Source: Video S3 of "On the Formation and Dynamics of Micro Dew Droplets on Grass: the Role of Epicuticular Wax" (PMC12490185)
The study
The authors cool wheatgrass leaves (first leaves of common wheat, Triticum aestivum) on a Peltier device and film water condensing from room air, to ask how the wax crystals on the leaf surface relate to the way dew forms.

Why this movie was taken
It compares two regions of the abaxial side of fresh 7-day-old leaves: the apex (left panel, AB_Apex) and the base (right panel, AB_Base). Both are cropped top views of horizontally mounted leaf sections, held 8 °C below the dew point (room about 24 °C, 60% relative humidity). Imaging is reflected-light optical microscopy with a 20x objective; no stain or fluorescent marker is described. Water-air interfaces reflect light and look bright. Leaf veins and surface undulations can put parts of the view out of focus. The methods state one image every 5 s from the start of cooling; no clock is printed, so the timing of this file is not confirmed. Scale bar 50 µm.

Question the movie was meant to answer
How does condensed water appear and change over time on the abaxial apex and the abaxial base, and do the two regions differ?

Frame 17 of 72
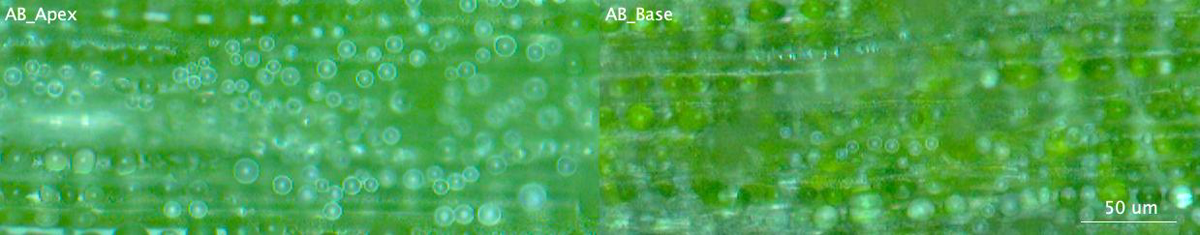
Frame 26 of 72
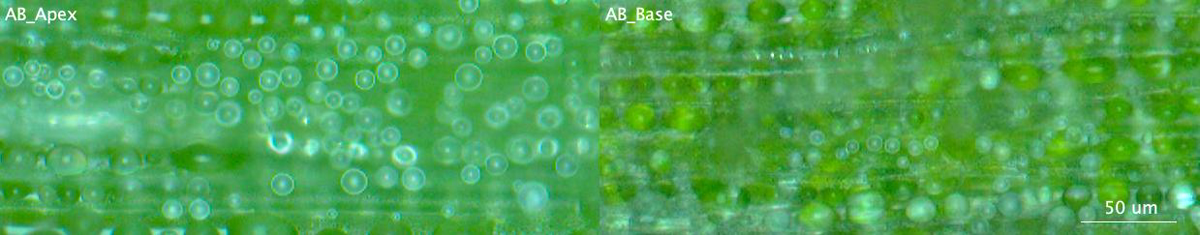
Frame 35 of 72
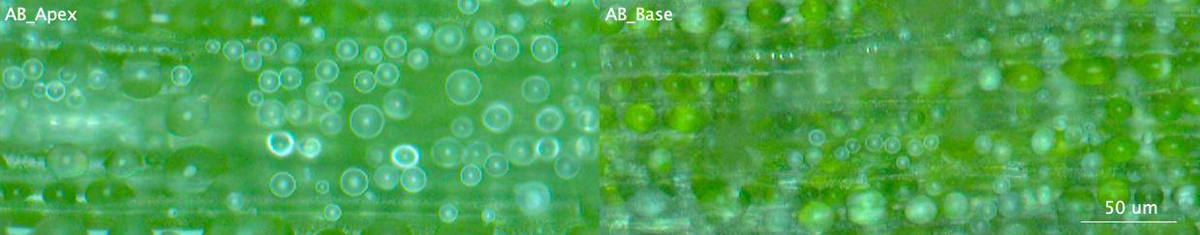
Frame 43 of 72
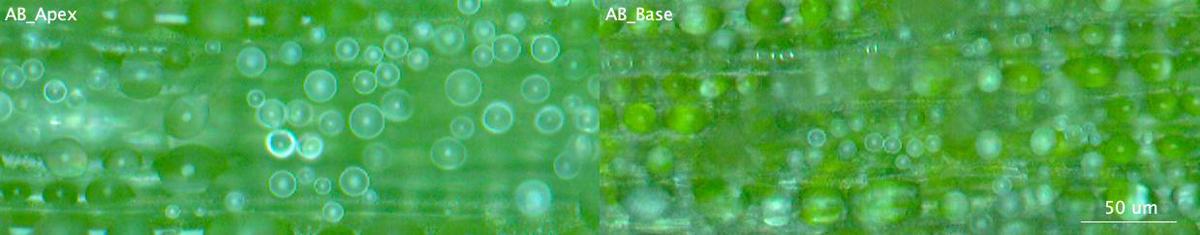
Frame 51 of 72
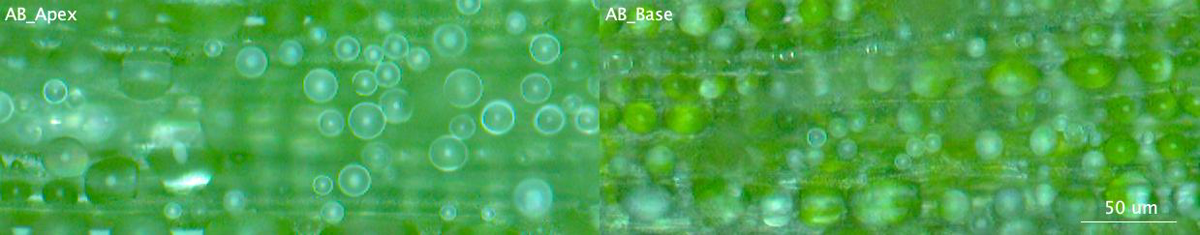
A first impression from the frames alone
Merged water settles nearly one drop diameter away from where its parent beads sat. Seen: four beads vanish as a clear body about 21 µm wide appears, matching their combined volume (note 4). Its centre lies about 15-20 µm from their volume-weighted centre by my reading. A four-bead merger on the lower file (frames 13-15) gives a drop within a few µm of its parents' centre, a useful contrast. Established: a merger driven only by internal surface tension should leave the centre of mass nearly in place unless substrate force, rolling or jumping moves it. Inference: the drop may have rolled or hopped and re-landed, or been pulled toward the depression by curvature or uneven adhesion. Dew could then move across the cuticle without being lost, so vanished beads elsewhere may be relocations.

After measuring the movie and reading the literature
Merging dew beads can shift sideways on wheat
On a wheat leaf, four or five microscopic dew beads merged between two frames into one drop about 17 µm to one side of them, a shift this large in only 2 of 10 mergers measured by hand, which fits the sideways sweeping already known on water-repellent surfaces.

Dew on the abaxial apex of a wheat leaf forms near-spherical beads that merge when they touch. The first reader noticed one merger whose product lay beside, not among, its parents. The observation holds; the wider inference does not.

Between frames 33 and 34 four ringed beads and a fifth faint one disappear and a clear body about 21 µm wide appears lower left. The image does not move. As spheres, the parents hold 0.89 (four) or 0.99 (five) of the product's volume, and its centre lies 0.83 or 0.78 product diameters, about 16-17 µm, from their volume-weighted centre.

I extended the same hand measurement to 10 mergers in this panel. Eight moved 0.07-0.37 diameters. One other, frames 51-52, moved 0.72, but its product is blurred and its volume ratio is 1.36. So 2 of 10 exceed half a diameter, one of them well resolved. The events were picked by eye, so this is not a rate. Five further groups vanish with no product in the crop, which speaks against the reader's idea that vanished beads elsewhere may be relocations: many seem to have left, or gone further than I looked.

The reader's own refutation test was a pre-existing drop at the landing site. A blurred bead did sit there until frame 30 and left a dark patch. Adding all its water still leaves 0.63-0.64 diameters, and cancelling most of the shift needs a hidden drop nearly as large as the product. No such rim or highlight is visible in frames 31-33.

In the adaxial-apex movie two mergers were measured: 0.48, and 0.40 or 0.87 depending on which beads took part. That may be a repeat, not a secure one. The abaxial base floods and cannot be tested.

Seen: loss of beads, gain of a volume-matched drop, and its offset. Not seen: the motion. Sliding, rolling and a short hop cannot be told apart at a nominal 5 s per frame, and the cause is untested. Uneven adhesion is the published cause on engineered surfaces, where this is called roaming; sweeping is described for multi-droplet mergers.

The source paper already states 'dislocation or departure' of merged droplets, and its figures and supplement show growth, time strips and jumping without centre shifts. What remains is a measured distance and volume balance for one event on a living leaf. A full count of mergers and high-speed side-view film would be the deciding tests.

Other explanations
1. Hidden water at the landing site captured the merger. About 25% that some took part; below 5% that it explains the whole shift. For: a faint ringed bead, about 22 px at (176,110), present to frame 30, gone at 31, leaving a dark patch near (172,120) partly visible since about frames 14-17. Against: no drop-sized rim or highlight in frames 31-33; adding a full 22 px bead still leaves 0.63-0.64 diameters; reaching 0.3 needs a 38 px hidden drop and 1.8 times the product's volume.
2. Short hop and re-landing instead of sliding or rolling. Untestable here; about 25% of the sideways reading. Fig. 7 shows out-of-plane jumping from the adaxial apex, rare on the abaxial base; it does not show the abaxial apex.
3. Beads jumped away and an unrelated drop landed. About 8%, raised because 5 S3 groups vanish with no local product, so jumping away is common here. Against: same step, adjacent, volume-matched.
4. Pull by leaf relief or a wettable spot. About 30% as a contributor; relief not measured, direction bias not tested.
5. Drift, splice or focus change. Below 2%: registration zero, neighbours unchanged.

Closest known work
Nearest: PMC11782698 (opened), condensate droplet roaming on nanostructured superhydrophobic aluminium. Same: coalescing condensate moves sideways in any direction and absorbs droplets. Different: high-speed film, steam, mean travel 744 µm, drop radius about 79 µm, against about 17 µm here. What is left as new: a measured distance and volume balance for one event on a living leaf.
PMC4698694 (opened): multi-droplet jumping on hierarchical surfaces; off-normal trajectories, sweeping of neighbours, uneven size or asymmetric adhesion proposed. Different: drops leave.
PMC12490185 (source, opened): dislocation or departure stated for this leaf, unmeasured.
PMC8319802 (not opened; search opening only): black silicon with two droplet motion modes.

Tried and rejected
Drift or focus jump. Fully pre-existing drop (frames 31-33; hidden-volume test). Automatic ring fits: sharp beads only. Hough pairing: returned nothing, test too noisy. Full census: not achieved. Viewed, not measured because parents or product were too faint or ambiguous: S3 22-23 and 43-44; S2 21-22, 24-25, 34-35, 36-37, 48-49. S2 40-41, 59-60 and 61-62 lose large drops with no product in the crop; S2 58-59 also loses beads without one. S2 33-34 has volume ratio 0.75; S3 27-28 has 0.50, so parents there are probably missed.

